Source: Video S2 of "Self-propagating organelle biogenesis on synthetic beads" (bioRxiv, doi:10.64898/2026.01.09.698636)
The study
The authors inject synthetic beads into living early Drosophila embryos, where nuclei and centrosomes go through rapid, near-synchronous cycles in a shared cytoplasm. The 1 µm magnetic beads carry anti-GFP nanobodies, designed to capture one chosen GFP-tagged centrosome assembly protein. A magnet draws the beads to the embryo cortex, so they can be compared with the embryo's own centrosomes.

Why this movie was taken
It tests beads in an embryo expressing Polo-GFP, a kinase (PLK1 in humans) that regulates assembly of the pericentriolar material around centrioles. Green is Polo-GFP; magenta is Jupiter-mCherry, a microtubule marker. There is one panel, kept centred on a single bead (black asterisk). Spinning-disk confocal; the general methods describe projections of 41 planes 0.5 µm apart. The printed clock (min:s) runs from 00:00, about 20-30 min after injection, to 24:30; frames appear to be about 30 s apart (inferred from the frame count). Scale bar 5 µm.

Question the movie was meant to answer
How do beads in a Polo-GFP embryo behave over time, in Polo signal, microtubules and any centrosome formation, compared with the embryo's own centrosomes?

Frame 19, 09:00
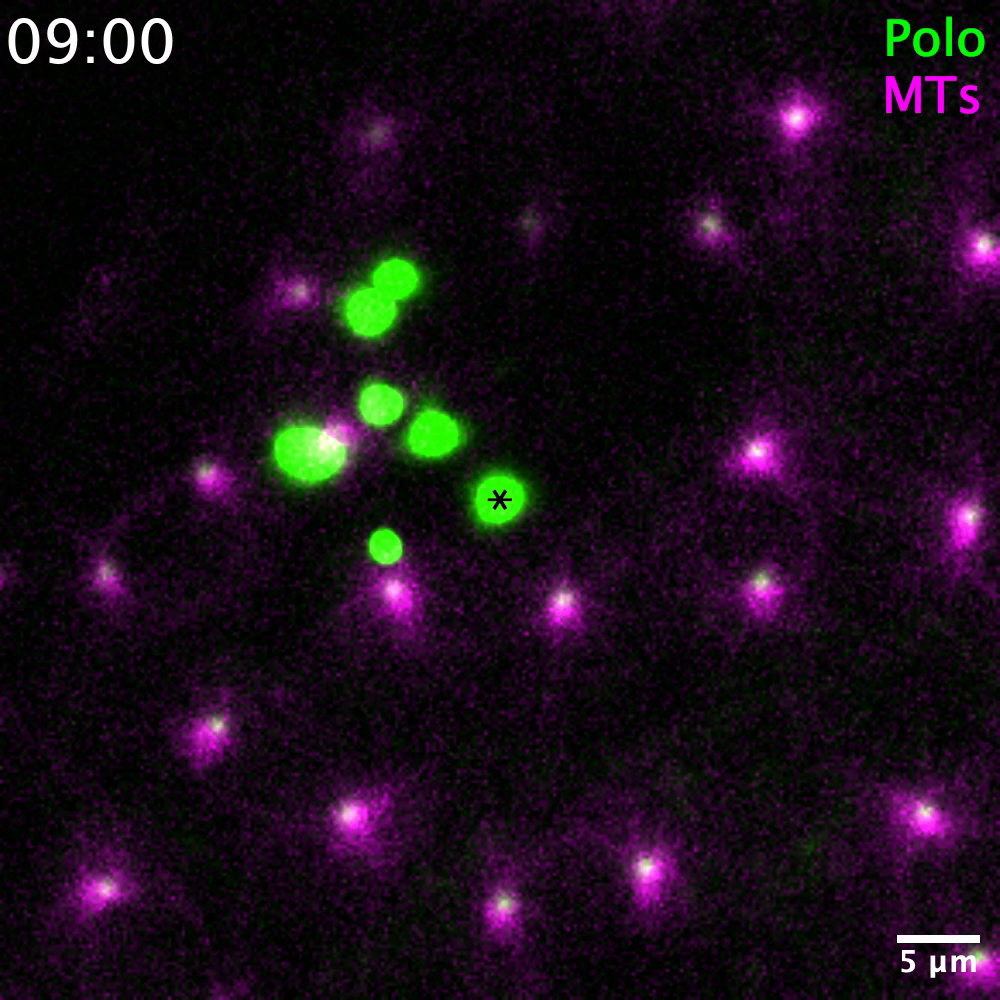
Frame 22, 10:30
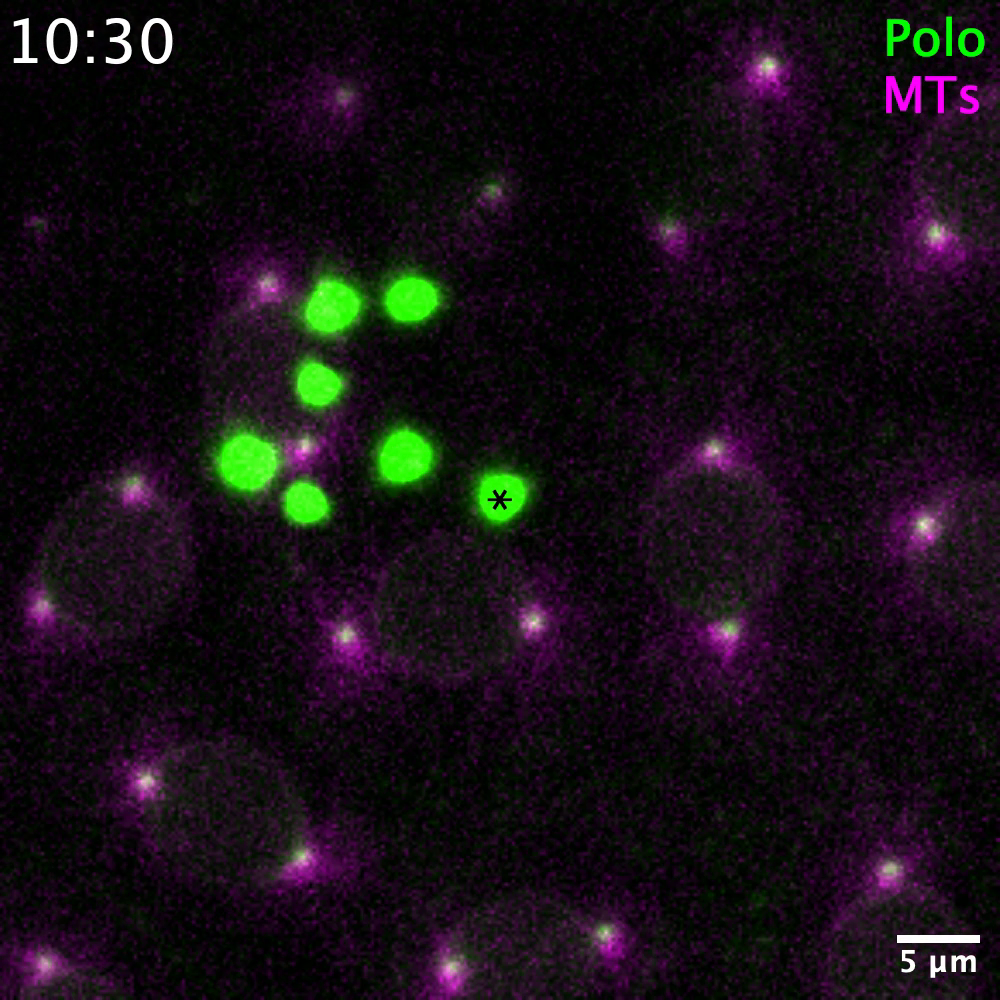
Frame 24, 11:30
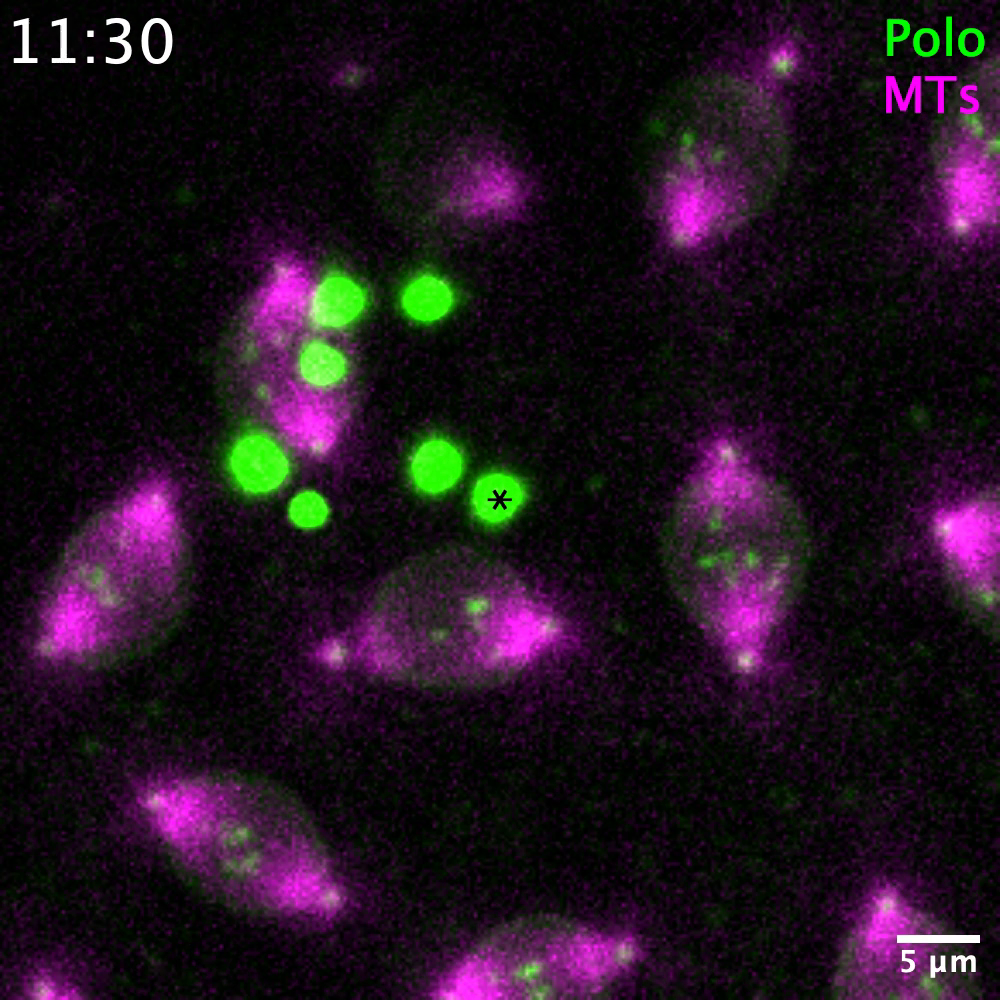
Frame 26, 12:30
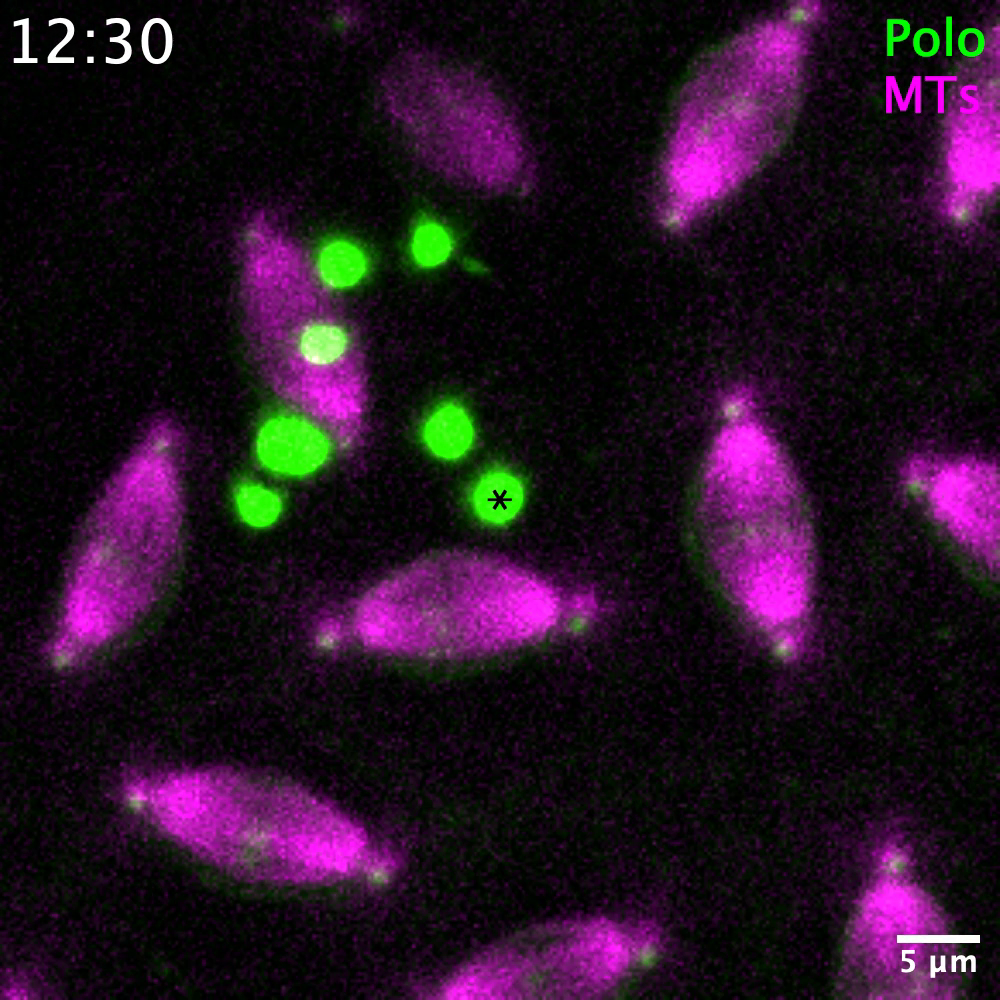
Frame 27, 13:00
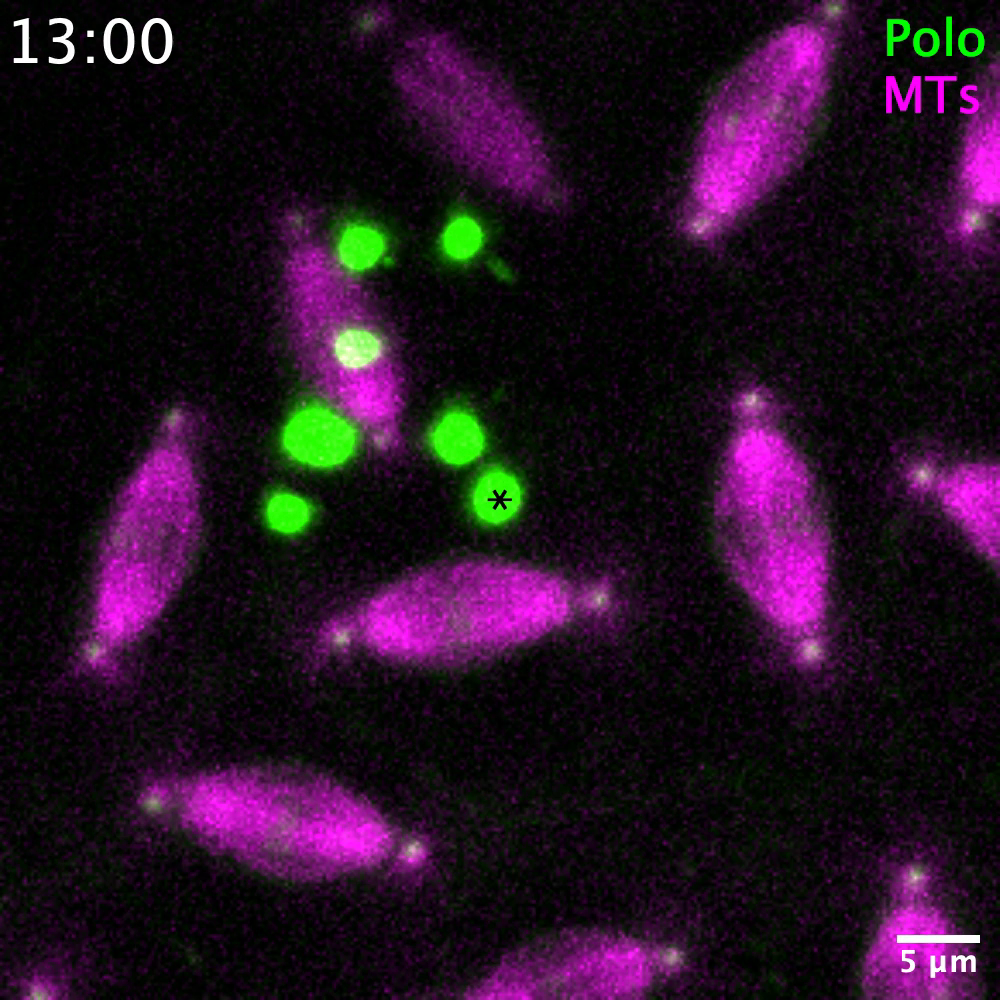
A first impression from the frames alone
Centrosomes that met a Polo bead lag behind their sisters at the next mitotic entry. Seen: at 09:00-09:30 one small bead lies about 2.7 µm from a centrosome whose aster looks normal. By 10:30-11:30 that centrosome lies off the nuclear edge and its aster is clearly weaker than its sister's. It invades the nucleus late. In the next cycle another bead touches a centrosome at 20:00-21:00, and at 21:30 that centrosome is again dimmer than its sister; the two are similar by 22:00. Established: Polo drives mitotic PCM growth. Inference: contact with a Polo-binding bead could briefly drain Polo or its partners, or mechanically loosen the centrosome from the nucleus. This qualifies the earlier idea that beads have no local effect. Against it: centrosomes next to the large bead at 11:00 and 22:00 have bright asters, and only two cases fit.

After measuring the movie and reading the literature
Late spindle entry not tied to bead contact
In one fly embryo with beads that bind Polo kinase, one centrosome that had met a bead sent microtubules into its nucleus about 30-60 seconds after its partner, but it had normal Polo, similar delays occurred far from visible beads, and only 3 of 6 centrosomes near a bead were dimmer than their partners, which is what chance would give.

Before mitosis each nucleus in the early fly embryo carries two centrosomes, whose microtubules enter it once the envelope opens beside them. The first reader saw two centrosomes that had met a Polo-loaded bead lag behind their partners, and suggested that the bead drained Polo or loosened the centrosome.

What cannot be tested comes first. There is one Polo-bead embryo, no bead-free or uncoated-bead partner, and only projections, so no cause is shown.

One of the two cases stands. A small bead came within about 2 µm of the left centrosome of the nucleus under the marked bead at frames 18-20 and was 7 µm away by frame 22. The asters were then still equal (122/123), so the weakness reported at 10:30 is absent. At frame 23 the right centrosome brightened and the left did not (114/194, the largest difference of 7 nuclei); the left stood 1-2 µm outside the nuclear edge. A bipolar spindle followed. The second case ranks eighth of thirteen nuclei and was brighter than its sister one frame before and after.

Polo loss is not the reason for the first: 160/155, then 138/123. Bead contact is not needed either: nuclei 24 and 18.5 µm from visible beads also lagged, although sister depth may contribute in the first and the second had only a 0.3 µm gap. Of six centrosomes near a bead at entry, three were dimmer than their sisters and three brighter.

Distance from the nucleus is the better lead, not a proof. The outlying centrosome was dimmer in 5 of 7 nuclei; two went the other way. The correlation is significant only at frame 45 (rho -0.77, partly circular), not at frames 23, 24, 43 or 44. Two further results go against me: nucleus 5 was dimmer beside a bead without any gap, and in the Plk4-bead movie two of five bead-near centrosomes were clearly dimmer, one the largest of fourteen pairs, though that one reversed by the next frame. A physical nudge by beads of any kind therefore remains possible.

The behaviour has a close relative in print. With one copy of polo, single centrosomes are displaced in prophase, fail at first to penetrate the envelope, and are recaptured (PMC3154958). The source paper does not report it: Figures 2 and S5 show other times and measure beads. What is left as new is only that it appears in this injected embryo, clearly in 2 of 7 nuclei. Whether beads lower Polo embryo-wide is untested; counting detached centrosomes with and without beads, in 3D, would decide.

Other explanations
1. Local drain of Polo by the bead: about 3%. Against: Polo equal in case 1; 3 of 6 bead-near pairs brighter. For: nucleus 5, slightly lower Polo (-0.22) and aster (-0.35) on the bead side.
2. Bead mechanically displaced or shielded the centrosome: about 20%, case 1 only. For: the bead came within 1.6-2.2 µm and the centrosome then moved about 3 µm; two of five bead-near centrosomes in S1 are clearly dimmer with beads that do not carry Polo. Against: lag in nuclei E and 4 without a visible bead; case 2 touched a bead and stayed attached. No test here separates it.
3. Embryo-wide Polo shortage (bead capture or genetic background) predisposing to displacement: about 15%, compatible with the best reading. For: resembles polo/+. Against: no bead-free control; genotype unread (Table S2).
4. Depth or projection: about 10% for case 1 (Polo and aster equal at frame 22 speak against), higher for E and for nuclei 3, 12 and I, where Polo is also unequal.
5. Ordinary sister variation: sufficient for case 2 (rank 8 of 13) and about 10-15% for case 1 (largest of 7).

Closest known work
PMC3154958 (Wang, Pinson and Archambault 2011; opened in passages) is nearest. Same: one of two centrosomes displaced from its nucleus in prophase, microtubules not penetrating the envelope at first, recapture by the spindle, mitosis completed; not seen in wild-type films. Differs: Polo lowered by gene dose or BI2536; no beads. Left as new: only that similar displacement occurs in this bead-injected Polo-GFP embryo (2 of 7 nuclei, frames 22-24, clearest), cause unknown.
PMC9156973 (opened in passages). Same: sister Polo asymmetry, early in S phase, essentially gone by its end. Differs: no beads, no nuclear gap.
PMC8767211, PMC11804907, PMC10898259: search results only, not opened.
Searches found nothing on Polo-binding beads delaying nearby centrosomes.

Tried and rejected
Automatic snapping across frames lost spots and was replaced by per-frame hand seeds. Local Polo drain: Polo equal. General bead-proximity effect: 3 of 6 dimmer; nearer centrosome dimmer in 3/7, 1/6 and 5/13 nuclei at frames 23, 24 and 44. Case 2 as a second example: average and reversing. Nuclear gap as a general predictor: 5 of 7, with D and G against and significance at frame 45 only, so not claimed as general. Frame artefacts: frames 50 and 51 nearly identical, no break in frames 17-25 or 40-45. S10: few nuclei with two clean centrosomes.

